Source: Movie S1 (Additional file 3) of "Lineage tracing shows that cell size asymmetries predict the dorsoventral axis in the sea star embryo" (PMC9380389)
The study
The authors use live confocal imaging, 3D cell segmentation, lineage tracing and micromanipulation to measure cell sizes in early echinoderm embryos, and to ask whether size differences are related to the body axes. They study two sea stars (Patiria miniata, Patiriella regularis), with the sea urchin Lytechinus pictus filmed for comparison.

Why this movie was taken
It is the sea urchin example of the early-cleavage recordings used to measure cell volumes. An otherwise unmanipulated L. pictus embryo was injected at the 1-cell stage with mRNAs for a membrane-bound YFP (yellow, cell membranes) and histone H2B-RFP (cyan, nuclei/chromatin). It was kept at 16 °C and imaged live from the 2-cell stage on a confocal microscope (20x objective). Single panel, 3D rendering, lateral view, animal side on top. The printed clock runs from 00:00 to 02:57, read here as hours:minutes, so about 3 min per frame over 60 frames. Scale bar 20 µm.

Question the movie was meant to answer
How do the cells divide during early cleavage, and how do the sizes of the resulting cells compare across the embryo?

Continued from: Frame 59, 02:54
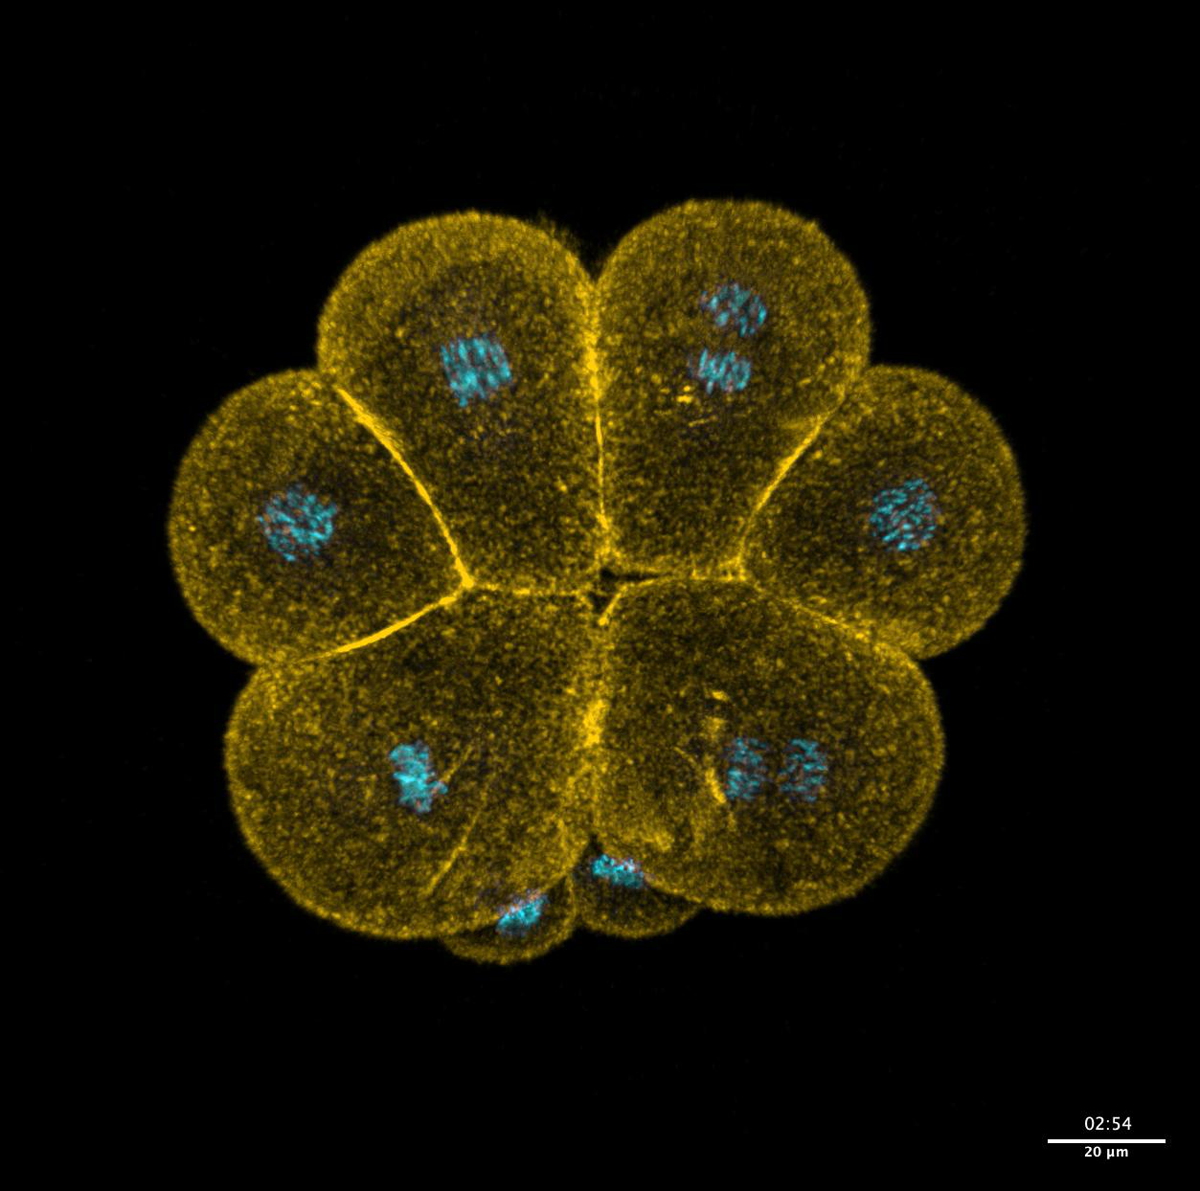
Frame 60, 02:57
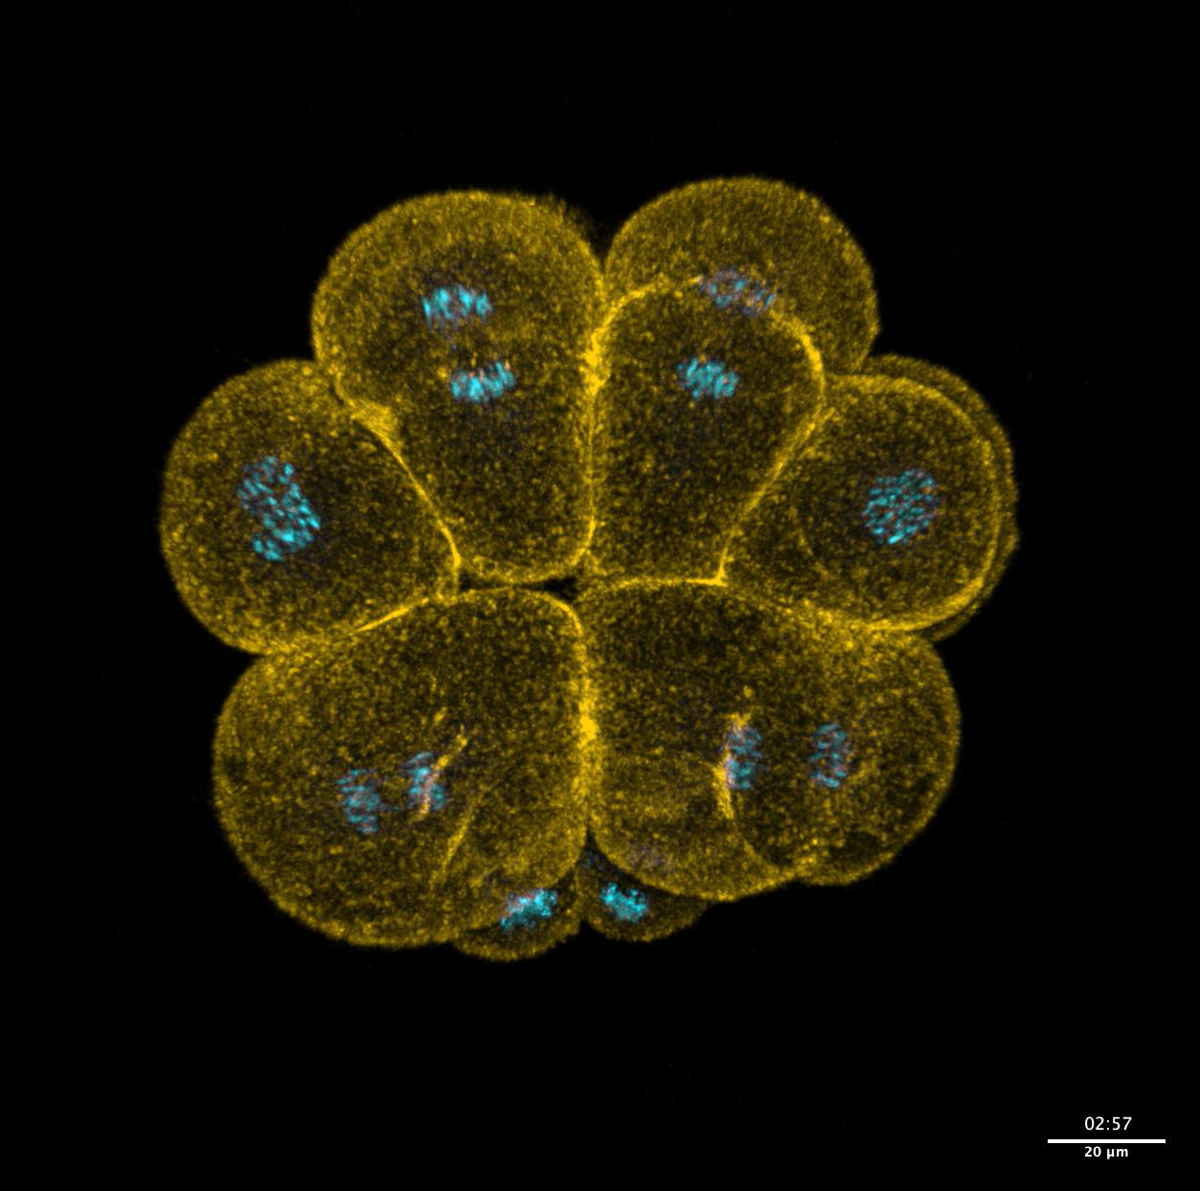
The embryo goes from anaphase into the first furrows of fifth cleavage, with the right-hand cells still leading. In the right inner mesomere, a YFP-labelled boundary now curves around the lower chromatid set, while the dimmer upper set lies beyond it. The overlapping daughters mean that this axis also tilts strongly in depth, so the roughly 16 µm between sets is a minimum. A new double outline around the right outer mesomere, whose chromatin remains a single round patch, suggests division nearly along the line of sight, although a hidden neighbour could contribute. The left outer mesomere's chromatin has lengthened to about 17 µm and is splitting into two bands, so all four visible mesomeres have probably reached anaphase or later.

The right macromere's sets reach about 15 µm apart and a notch cuts its vegetal margin, supporting the predicted side-by-side division. The left macromere's plate has split by 11 µm, with a thin chromatin strand still joining the sets, and the left inner mesomere's sets are 14 µm apart, both without a clear furrow.

The right micromere's chromatin sits closer to the pole, with a faint patch behind the macromere, perhaps its separating sister set. The recording ends before micromere furrowing, leaving unequal division there untested.

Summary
Maternally supplied cytoplasm is partitioned by rapid divisions about 48-51 min apart; each spindle's direction and position predict the daughters' arrangement and sizes. The two-cell embryo (00:00) enters second mitosis by 00:12-00:24 and probably completes a meridional cleavage by 00:36, with sister cells hidden in depth. Third-cycle metaphase plates then lie edge-on (01:12), anaphase begins by 01:18, and equatorial furrows complete animal and vegetal tiers by 01:39. In the fourth cycle, vegetal chromosomes end up near the pole, the right-hand ones after first recentring, while animal chromosomes remain near-central (02:06). Cleavage from 02:09 to 02:24 therefore yields similar mesomeres in the animal half, but macromeres and small micromeres vegetally, one micromere from each visible macromere. Fifth mitosis starts at about 02:42, with micromeres lagging, and the first furrows appear by 02:57.

Throughout, cells round up at division and press together in interphase, probably as cortical tension rises and falls. Aster pulling and cortical capture, known from other work, probably position the nuclei and spindles, but neither was labelled.

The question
The movie answers the question partly. Division directions are clear for third cleavage (01:12-01:39), but second cleavage is inferred because its sisters are hidden. Sizes are similar at two cells (00:00). After third cleavage, animal cells are wider than vegetal ones (about 68 versus 58 µm at 01:42) and cover roughly 35-40% more projected area, a difference still present when fourth mitosis begins. Fourth cleavage gives the clearest contrast: at 02:27 the mesomeres are similar (about 46 µm wide), the macromeres are largest (about 60 µm), and the polar micromeres are only about 25 by 30 µm where their outlines can be traced. Size therefore varies strongly along the animal-vegetal axis, but without a simple gradient. Hidden cells and overlap prevent volume measurement; that needs the full 3D segmentation.

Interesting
1. The embryo's right half leads the left in every mitosis recorded: chromatin condenses first there at 00:12, anaphase is ahead at 01:18 (17 versus 11 µm between sets), and the lead recurs at 01:54-02:06 and 02:42-02:57. The lag, usually one frame or less in the later cycles, may be inherited from the first two blastomeres. I am confident of the lead in the visible cells, but not of its cause; uneven mRNA or imaging conditions could contribute. Tracking all lineages in many embryos, and varying the injection site, would test this.

2. Third cleavage looks unequal, with larger animal cells, before micromeres form (01:27-02:06), perhaps because its spindle sits slightly vegetally. I am fairly confident of the difference in outline but not of its size in volume. In another sea urchin AGS knockdown did not affect this cleavage, although it blocked the vegetal nuclear shift and micromere formation (PMC6706577), so a separate cue may act. Segmented volumes compared with labelled spindle positions would test it, as would disturbing vegetal Dishevelled.

3. Macromere nuclei start about 6 µm vegetal of mid-height after unequal cleavage (02:27), return to within 1 µm by 02:45, and then form sideways spindles (02:54-02:57). In another sea urchin, AGS persists at the vegetal cortex until the 32-cell stage (PMC6706577), so the micromeres probably take the capturing cortex with them and free the macromeres to recentre. The recentring and sideways axes are clear, the mechanism a guess. Labelling AGS and microtubules, then ablating one aster or transplanting cortex, would test this.

